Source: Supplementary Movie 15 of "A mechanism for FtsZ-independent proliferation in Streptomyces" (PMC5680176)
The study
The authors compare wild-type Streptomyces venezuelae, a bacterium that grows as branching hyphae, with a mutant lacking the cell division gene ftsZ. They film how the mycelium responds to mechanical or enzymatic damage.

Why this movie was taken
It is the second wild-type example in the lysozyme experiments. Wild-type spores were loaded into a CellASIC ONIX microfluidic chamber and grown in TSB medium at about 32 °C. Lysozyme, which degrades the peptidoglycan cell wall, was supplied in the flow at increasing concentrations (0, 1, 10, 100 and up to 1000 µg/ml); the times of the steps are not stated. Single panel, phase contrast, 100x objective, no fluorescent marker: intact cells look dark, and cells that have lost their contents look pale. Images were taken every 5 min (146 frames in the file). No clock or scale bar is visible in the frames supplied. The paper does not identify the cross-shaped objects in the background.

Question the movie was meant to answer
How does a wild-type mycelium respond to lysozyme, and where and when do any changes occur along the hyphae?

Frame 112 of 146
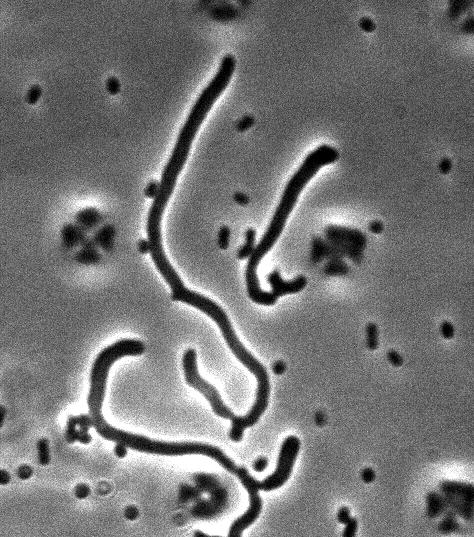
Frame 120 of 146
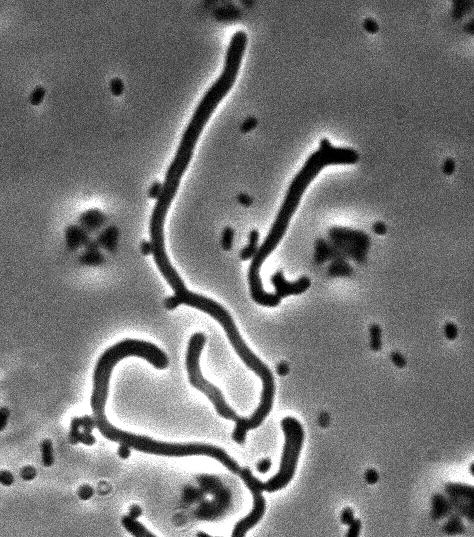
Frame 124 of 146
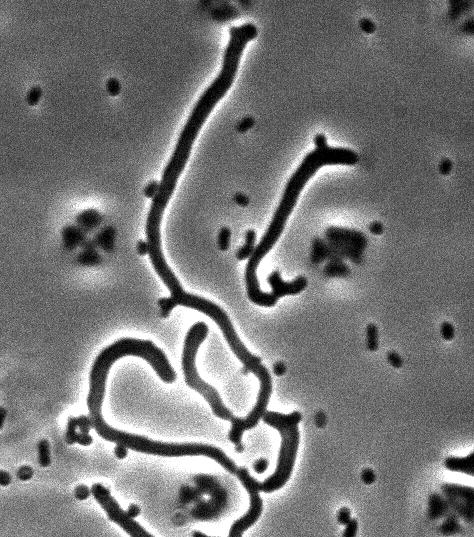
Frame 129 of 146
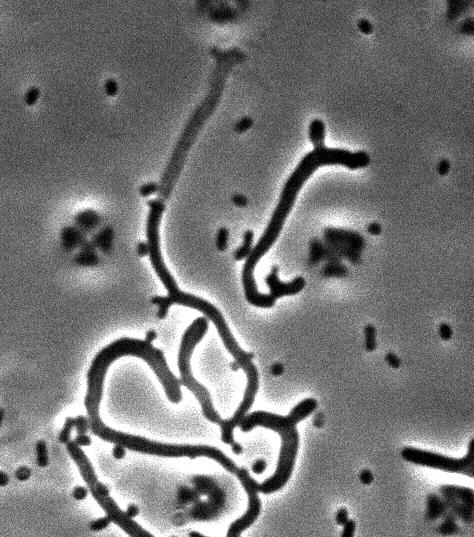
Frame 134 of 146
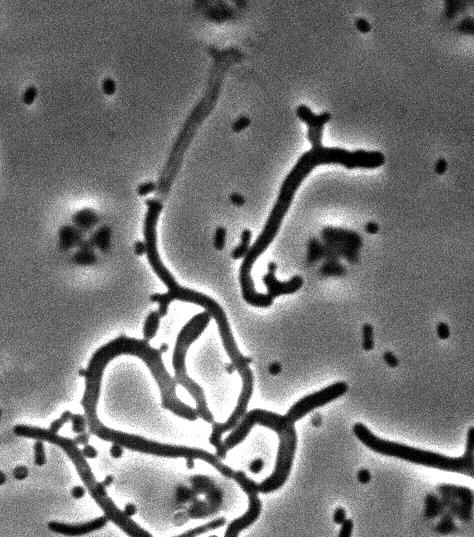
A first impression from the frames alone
Three separate tips flatten or flare and give T-shaped ends within about 80 minutes, before any visible lysis. The central germling's tip broadens by about frame 108-112 and resolves into two opposed points by frame 117-120. The oldest filament's broad hypha does the same by frame 124. The long germling's tip is flared to both sides by frame 124, and its ghost keeps that shape. These tips had grown for hours without splitting. Loss of one focused polarity site in separate germlings suggests a shared trigger, such as a lysozyme step acting through wall stress on the DivIVA complex. The trigger is inferred. The long germling's tip also touches a fixed object, and the curled hypha's tip does not form a T, so sensitivity differs between tips.

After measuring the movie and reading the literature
Three bacterial tips fork; lysozyme not required
In a lysozyme experiment three of five followed tips of a thread-like bacterium widened and forked, at times spread over about 95 minutes, but forked ends also appear in two of the paper's movies with no lysozyme listed, so a fork alone does not show enzyme action.

Streptomyces hyphae grow at their tips, and branches normally arise behind them. The first reader saw three tips flare into T-shaped ends in a lysozyme movie and proposed that a dose step disturbed the tip growth complex. Three tests of that idea cannot be run: dose times are not given, this movie has no DivIVA marker, and no matched enzyme-free control of unlabelled spores was scored.

The shapes are real. Three of five followed tips widen and fork. The central germling broadens from about frame 104, turns right and leaves a bud at its old apex by 116-118. The broad second hypha turns left at 120-121 and its other shoulder becomes a branch by 124-128. The long germling flares at 123, is forked at 124-126 and is pale at 127. Width near the ends rises from 12-14 px to 23-24 px, partly because turning and budding add area. Onsets at about 104, 117 and 122-123 are spread over some 95 minutes, so the tips did not act in unison. Side branches were starting along hyphae at the same time, and the central germling had made a three-pronged body 5.5-7 hours earlier.

Other movies speak mainly against lysozyme as a necessary cause. In Movie 2, with no lysozyme listed, one of three tips viewed closely forks and becomes three-pronged, another turns and buds from the outside of its bend, and a third does not fork. In Movie 35, a wild-type fragment, both ends viewed closely fork. In wild-type lysozyme Movie 14, neither of two followed tips forks; the hyphae swell behind the apex.

Evidence against the ordinary reading also exists. Unlabelled wild-type germlings in Movie 27 show no fork in sampled frames 46-120, though pulse times are unknown. Movie 2 carries a wall label and its strain is not stated in the text read. Movie 35 is a damaged fragment, picked as an undefined pattern. Wall stress could therefore be common to these cases.

The paper uses this movie for compartment-limited lysis; Fig. 2 shows Movie 14 and no forked tip. The nearest opened paper shows DivIVA tip foci splitting to seed branches in S. coelicolor; disassembly of the apical complex giving several branches is described for AfsK overexpression. What is new is only a description of three tips in one movie.

Ordinary branching at or near the apex is the best reading, at about 55%. Cause and mechanism are untested. Whether sublytic lysozyme raises forking frequency remains open and needs logged doses beside enzyme-free spores.

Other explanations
(1) Rising lysozyme stresses the wall and raises forking, about 25%. For: enzyme is given in rising steps; the long germling goes pale 1-2 frames after forking; Movie 27 shows no fork in sampled frames. Against: onsets staggered by ~95 min; forks with no lysozyme listed; 0 of 2 tips followed in wild-type lysozyme Movie 14 fork, they swell behind the apex instead; 2 of 5 tips here make no T. Not excluded: a gradual effect on frequency.
(2) Another chamber-wide change (flow, temperature, nutrient) or crowding driving the branching wave, about 15%. For: side branches start at 112-134. Against: staggered tip onsets. No log, so untested.
(3) Obstacle contact, about 4% as the main cause. It could apply only to the long germling, which forks beside a post; the other two forked in open space.
(4) Imaging artefact, about 1%. Prongs persist and grow over many frames.
A general wall-stress response (label, damage or enzyme) would combine (1) with the main reading and cannot be separated here.

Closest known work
Nearest opened: PMC3297577, S. coelicolor. DivIVA tip foci split and leave a focus just behind the tip that later makes a branch; 42 of 52 traced nascent branches. Same: a second growth site derived from the tip. Differs: usually behind the tip and delayed; no broad T-shaped apex or lysozyme in passages read.
PMC13432765 (passages opened). Cites Hempel 2012 (not opened) for AfsK overexpression disassembling the apical polarisome to give multiple branches; DivIVA overproduction gives hyperbranching and bulging. Same: one growth site replaced by several. Differs: genetic triggers.
PMC5680176 (source, opened). Bulging then branching in regrowing fragments; DivIVA-mCherry at poles and branch sites. Same species and chamber. Differs: not intact tips before lysis.
PMC3718342 (listing only, not opened): Scy tip protein.
Left as new: only a description of three forked wild-type tips, with times, in this lysozyme movie.

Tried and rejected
One instantaneous shared trigger: not supported, onsets spread over ~95 min. Lysozyme as a necessary cause: came out against, Movies 2 and 35. Artefact: rejected. Skeleton endpoint count: abandoned, dominated by spores, posts and noise. Width rows where masks merged with posts or neighbours (central 88-94; long germling 98-104 and 119) were discarded. Movie 36 with DivIVA: too coarse in time. Movie 35 contains some black frames (44, 45, 134), ignored. Search for papers on lysozyme or wall-inhibitor-induced forking found no direct match.

